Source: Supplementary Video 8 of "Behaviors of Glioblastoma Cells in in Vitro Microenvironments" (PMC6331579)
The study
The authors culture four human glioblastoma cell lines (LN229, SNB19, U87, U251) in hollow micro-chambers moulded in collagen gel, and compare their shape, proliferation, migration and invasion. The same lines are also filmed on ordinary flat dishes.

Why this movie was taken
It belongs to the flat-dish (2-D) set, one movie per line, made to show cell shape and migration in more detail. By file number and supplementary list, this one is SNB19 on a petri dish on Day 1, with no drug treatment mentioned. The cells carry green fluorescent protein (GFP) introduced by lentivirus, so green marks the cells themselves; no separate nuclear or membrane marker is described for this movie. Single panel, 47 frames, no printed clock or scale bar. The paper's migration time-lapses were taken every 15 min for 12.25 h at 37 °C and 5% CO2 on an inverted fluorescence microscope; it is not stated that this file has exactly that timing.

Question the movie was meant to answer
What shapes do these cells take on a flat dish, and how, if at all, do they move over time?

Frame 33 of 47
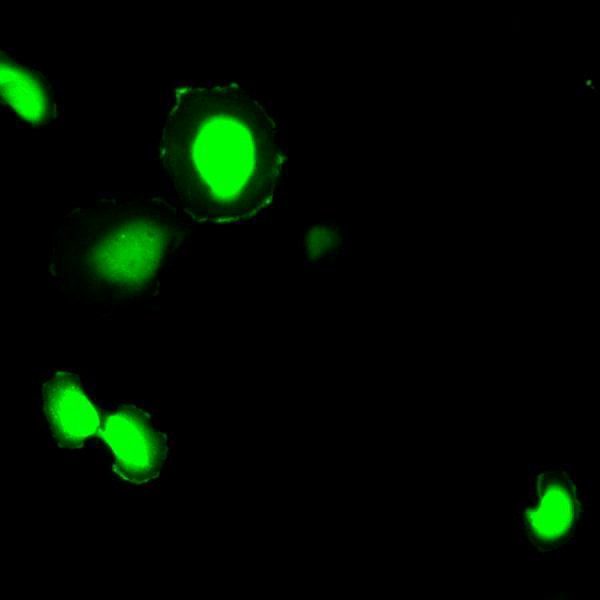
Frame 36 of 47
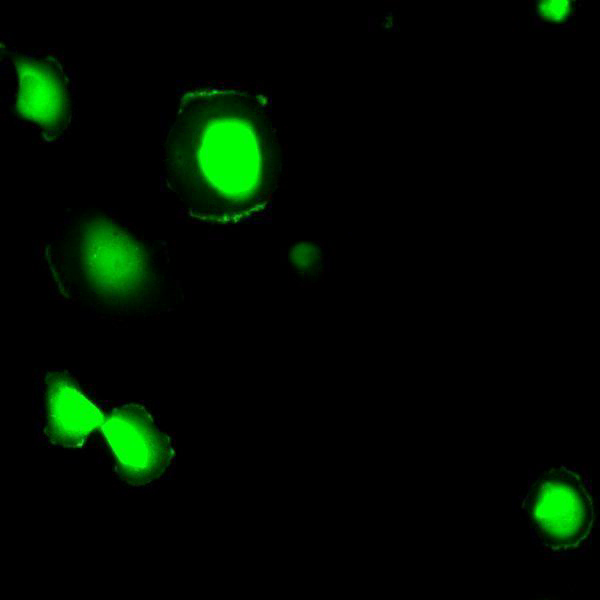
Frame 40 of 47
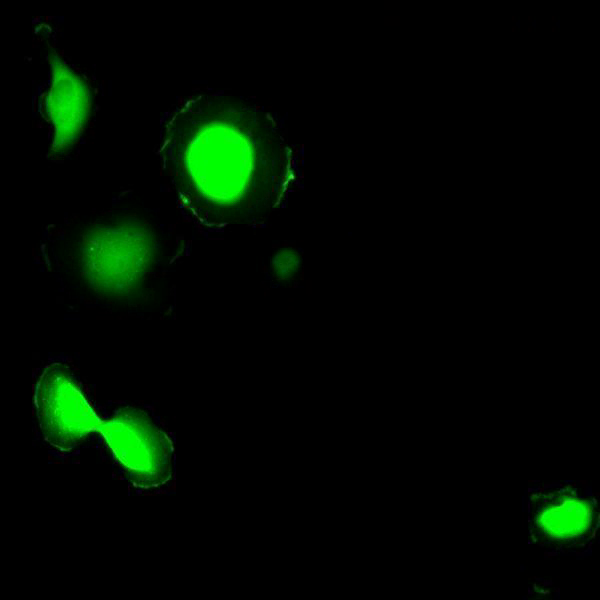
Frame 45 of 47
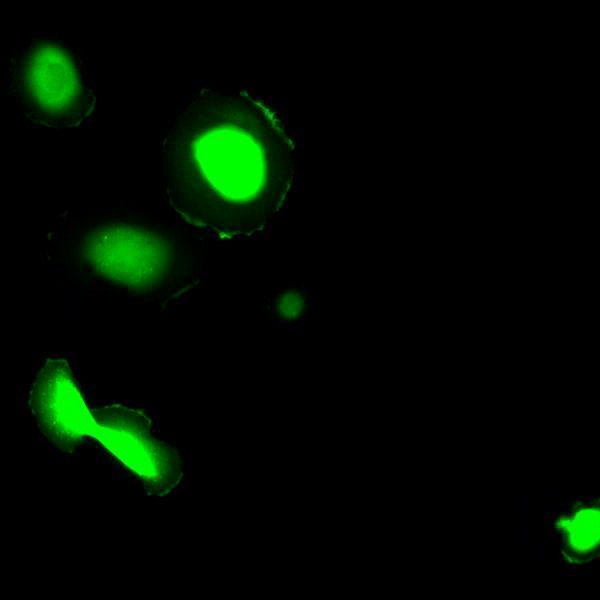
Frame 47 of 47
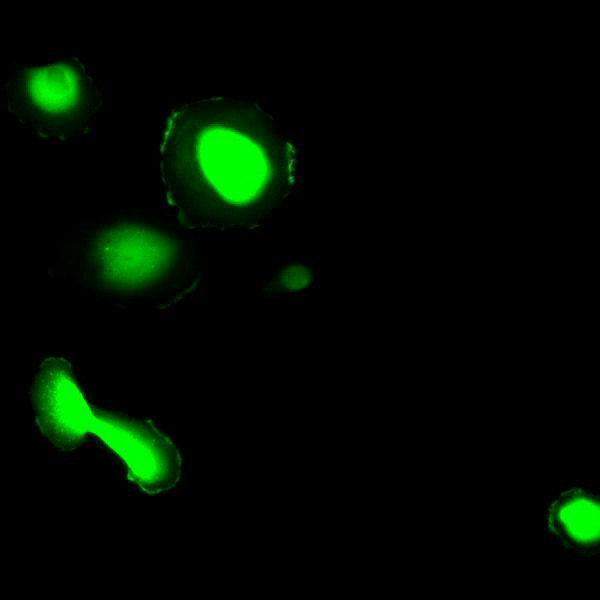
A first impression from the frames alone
A nearly severed connection fills in again, raising the possibility of reversal of separation. The waist is split by a gap in frames 31-33, forms a single point in frames 35-36, and is broad, bright and continuous by frames 45-47. The notes favour adhesion or overlap. Late regression of an unfinished division, reopening of a bridge, or cell fusion would also thicken the neck, and these would join two cytoplasms and might yield a binucleate cell. Overlap as one cell slides over the other would look similar, and saturation prevents a decision. This is the event with the largest possible consequence in the movie, although the unusual reading is not the most likely.

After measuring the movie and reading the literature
Refilled neck does not prove cells rejoined
A dimmed link between two brain-tumour cells brightens again, but the link was never cut and the image is too saturated to tell touching from merging; in a companion movie one sister pair looked merged and then parted, while another stayed as one body.

What cannot be tested comes first: this movie has no membrane or nuclear label, about 2,000 pixels of the pair are clipped in every frame, and it ends with the neck filled. One pair is involved, and it is not seen to part again (0 of 1).

What is seen: in a two-lobed SNB19 pair the weakest point of the brightest path falls to 139 of 255 in frame 32 and is 249-252 in frames 43-47; the bright neck widens from 5 to about 19 pixels. Focus and brightness of another cell are stable. The link was never cut, since a lower strand persists.

Does the filling mean reversal? A filled neck is weak evidence. The seam disappears in frame 26 between frames 25 and 27 where it is seen, and a dim line returns in frame 42. A lamella veil lies over the upper edge of the neck late on. But no seam is seen in frames 43-47, and the lobes, which drew apart in frames 33-41, stay 74-80 pixels apart while the neck widens. That neither shows continued separation nor rounding into one cell.

The LN229 dish movie gives filmed sisters, and its evidence is split. Pair 1 was fully apart, looked continuous, and parted again (0, 252-253, 22). Even before its first separation its neck thickened from 13 to 19.5 pixels and then parted, close to the SNB19 case. Pair 2 goes against me: two bodies in frames 8-9 become one of about their joint area (2,911 to 2,900 pixels by frame 13) and travel as one body with one main core and one lamella, with no split seen up to frame 47, though at the frame edge from frame 23. That could be sister re-fusion or two tightly stacked cells. So 1 of 2 re-meeting pairs parted.

I favour contact and overlap of two cells (about 65%) or a never-cut bridge of changing thickness (about 23%) over reversal (about 10%). Mechanism is inferred, and I claim nothing beyond this pair.

No passage or figure examined in the paper shows it. Linked daughters pulling as separate units are known (PMC5823655; PMC9730121), as is reversal under nanotubes (PMC4910772) and sister re-fusion in Hodgkin cells (PMC5432067). The lead worth following is LN229 pair 2, with nuclear and membrane labels and unsaturated imaging.

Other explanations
(a) A never-cut post-mitotic bridge that thickens and thins under traction, without reversal: about 23%. For: continuous strand f30-34; in LN229 pair 1, before its first separation, the neck went from 13 px (f5) to 19.5 px (f7) and the pair still parted (0 px in f10), a close match. Against: the f25-29 seam spans a broad interface. (b) Reversal or re-fusion into one cell: about 10%. For: filled neck to the end; LN229 pair 2 divides by f3, is two bodies in f8-9 (areas 1,496 and 1,415 px, summed signal 185k and 199k in f9), and from f13 is one body (2,900 px, 356k; 376k in f16-17) moving with one lamella and one main core, never seen to split to f47. Against: SNB19 lobes stay two, 74-80 px apart, and do not round up together. (c) Pure focus, exposure or compression artefact: about 2%; other cells stable.

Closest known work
Nearest opened: PMC5823655 (passages): linked post-mitotic fibroblasts pull apart as independent units and break the bridge by traction; regressed binucleate cells move as single units. Same: two lobes linked while pulling. Differs: fibroblasts held in suspension, midbody markers used. PMC9730121 (opened, passages): review; daughters move apart and sometimes back towards each other before abscission; bridge regression and cytofission described. PMC4910772 (opened, passages): labelled reversal to binucleate cells when long nanotubes block division. PMC5432067 (opened, passages): cites Rengstl et al. 2013 (not opened) for re-fusion of tethered sisters in Hodgkin cells. Left as new for the SNB19 pair: nothing established. Searches returned no glioblastoma sister re-fusion, a limited search; LN229 pair 2 is an untested lead.

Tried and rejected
Red and blue channels and green 235-255 gave only compression texture, no seam or nucleus. Rim length in a check was capped at 140 px, so a check was used. Lobe finding in a check is unreliable before about f16. My earlier statement that lobes keep separating during the refill failed: flat in f41-47. My earlier control used only LN229 pair 1; pair 2 went against it. Summed signals are partly clipped and are not strict conservation; pair 2 touches the frame edge in nearly every frame from f23, so a split outside the view cannot be excluded. A core count by local maxima also picks up lamella rims and neighbours and was used only with the pictures. Later LN229 divisions (from about f36 and f42) were not followed to an outcome.

